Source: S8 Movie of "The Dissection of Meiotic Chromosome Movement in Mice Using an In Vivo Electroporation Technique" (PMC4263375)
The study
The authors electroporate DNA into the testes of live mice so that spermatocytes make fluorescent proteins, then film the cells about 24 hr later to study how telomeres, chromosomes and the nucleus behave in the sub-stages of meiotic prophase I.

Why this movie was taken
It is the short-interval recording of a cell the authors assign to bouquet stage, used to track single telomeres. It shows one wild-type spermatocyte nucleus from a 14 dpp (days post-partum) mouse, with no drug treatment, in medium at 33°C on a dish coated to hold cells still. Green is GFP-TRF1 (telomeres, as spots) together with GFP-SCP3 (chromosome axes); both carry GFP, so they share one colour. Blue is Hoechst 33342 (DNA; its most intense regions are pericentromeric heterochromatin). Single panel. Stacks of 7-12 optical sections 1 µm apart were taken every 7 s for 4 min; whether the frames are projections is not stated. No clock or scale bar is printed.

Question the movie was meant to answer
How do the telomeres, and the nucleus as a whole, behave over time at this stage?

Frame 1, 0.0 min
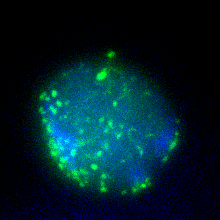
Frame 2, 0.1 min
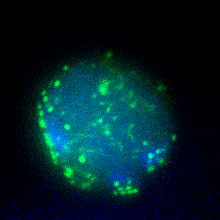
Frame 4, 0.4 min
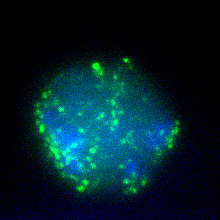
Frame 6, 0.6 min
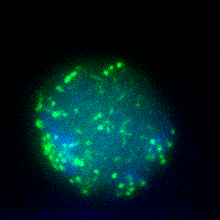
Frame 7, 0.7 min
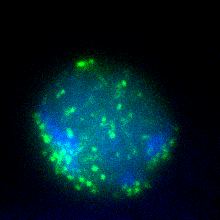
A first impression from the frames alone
The two opposite telomere groups often seesaw: one lies on the rim when the other lies over its chromatin. Frames: the crowd lies mainly on the rim while flank-mass TRF1 spots lie over their mass at 0.1, 0.6 and 1.4-1.6 min. The reverse holds at 0.4, 0.7 and 2.4 min, with the crowd over the large mass and the flank spots forming an outer cap. Frame 5 is an exception, with both over their masses. The flank pattern also flips almost every frame at 1.9-2.2 min (over, cap, over, cap). Inference: this is what nodding about an axis lying in the image plane would give, with a period possibly close to the 14 s sampling limit. If so, much apparent single-telomere sliding, cap formation and crowd spreading is one oscillating whole-nucleus (or whole-cell) motion. The notes invoke tilt event by event but never test this cross-nuclear relation.

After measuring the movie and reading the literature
Telomere seesaw unproven; chromatin masses move together
In one bouquet-stage mouse sperm-precursor nucleus, telomere groups on opposite sides were in opposite states in only 10 of 28 frames, so the reported seesaw is not a rule; what is seen is that two DNA-dense masses shift left or right together in 27 of 28 usable steps, for a reason the flat movie cannot settle.

A bouquet nucleus has many telomeres crowded on one side. Here the crowd lies on a large heterochromatin mass, with a smaller mass on the opposite flank and another near the bottom. The first reader proposed that the two telomere groups seesaw, one on the rim while the other lies over its chromatin, because the whole nucleus nods.

The telomere seesaw is not a rule. The groups are in opposite states in 10 of 28 frames, and their indices correlate at +0.29. Six of the eight named seesaw frames do look as described, and those six are most of the ten. With three to eight flank spots, single frames flip easily. The null does not exclude nodding, since simulated nodding gives only a weak signal in the spot-offset measure.

The masses show something firmer, in this one cell. Flank and bottom masses step the same way in x in 27 of 28 usable steps, and this holds beyond outline shift in 6 of 6 outline definitions. Crowd and flank agree in 22 of 26 steps, but that coupling outlasts outline shift in only 2 of 6 definitions, so a three-mass rocking is not secured. Patch matching gives the same picture in Hoechst, weaker in GFP. The crowd's and flank's rim distances are anticorrelated in level (20 of 28 frames opposite), yet opposite in only 16 of 27 single steps. This is a slow relation at best.

Why is untested. The decisive measure, depth, is absent from the file. A rigid-rotation fit agreed between colours for in-plane turning but for neither tilt axis, which speaks against calling telomere sliding one rigid motion. The crowd moves too little for a rigid tilt, and the right edge of the nucleus moves more than the left with little relation between them, so deformation is a close rival. Rocking also needs the two masses to rest towards one face; antipodal masses at the equator would leave the rim together. No 14 s period was found.

None of four other movies repeats it, though they test it weakly.

The source paper shows this cell in S5B and Fig 5A, calls its rotation largely suppressed and its clustered telomeres constrained, and reports shape oscillation in other cells; it does not describe this coupling. Reversing 'wiggling' of pachytene spermatocyte nuclei is published (PMC6096571). What remains new is one bouquet-stage example without proof of tilt. The original stacks would decide.

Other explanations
(1) Nuclear deformation or non-rigid shift of chromatin, with the crowd held: about 40% as main cause, may coexist. For: right outline edge steps SD 3.6 px against 1.7 left, edges barely correlated (0.20); crowd moves least although rigid tilt predicts about 0.9 of the bottom mass; tilt fit failed. Against: flank and bottom move together in both colours. The small crowd motion may in part reflect its large, clipped segment. (2) Cell or stage drift: under 5% alone, as the outline centroid moves 1.4 px, but outline shift accounts for crowd-flank coupling in 4 of 6 definitions. (3) Changing section or projection range or motion within a stack: about 20% for single over/cap flips, under 5% for common mass steps; the Methods do not say how frames were made. (4) Frame choice plus few flank spots (3-8) for the telomere seesaw: about 75%; named frames supply 6 of the 10 opposite frames. (5) 14 s aliasing: not supported; motion faster than 7 s is untested.

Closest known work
PMC6096571 (opened): live mouse meiocytes, one plane every 1.5-2 s; pachytene spermatocyte nuclei 'wiggle' (6 cells), mostly 0.5-1.5 degrees/s, zygotene oocytes rotate one way; Discussion notes back-and-forth oscillation is commonest in maize. Same: reversing nuclear motion. Left as new: a bouquet-stage spermatocyte and coupled masses, in one cell, tilt not shown. PMC4263375 (source, opened): rotation, shape oscillation, constrained cluster. PMC9140367 (opening only): review of meiotic chromosome and nuclear motion. PMC11252379 (opening only): Arabidopsis centromeres move without coordination, a contrast.

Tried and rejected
Spot-over-mass index at several thresholds (no anticorrelation); sphere-warp rotation fit (tilt not reproducible between colours, some green fits at the 30-degree search edge); outline-subtracted correlations (biased by the shared term, replaced by partial correlations, which weakened crowd-flank coupling); search for a 14 s period (none); mass tracking in S3-S5 (short, mixed); simulation showing spot offset is a weak test of nodding.

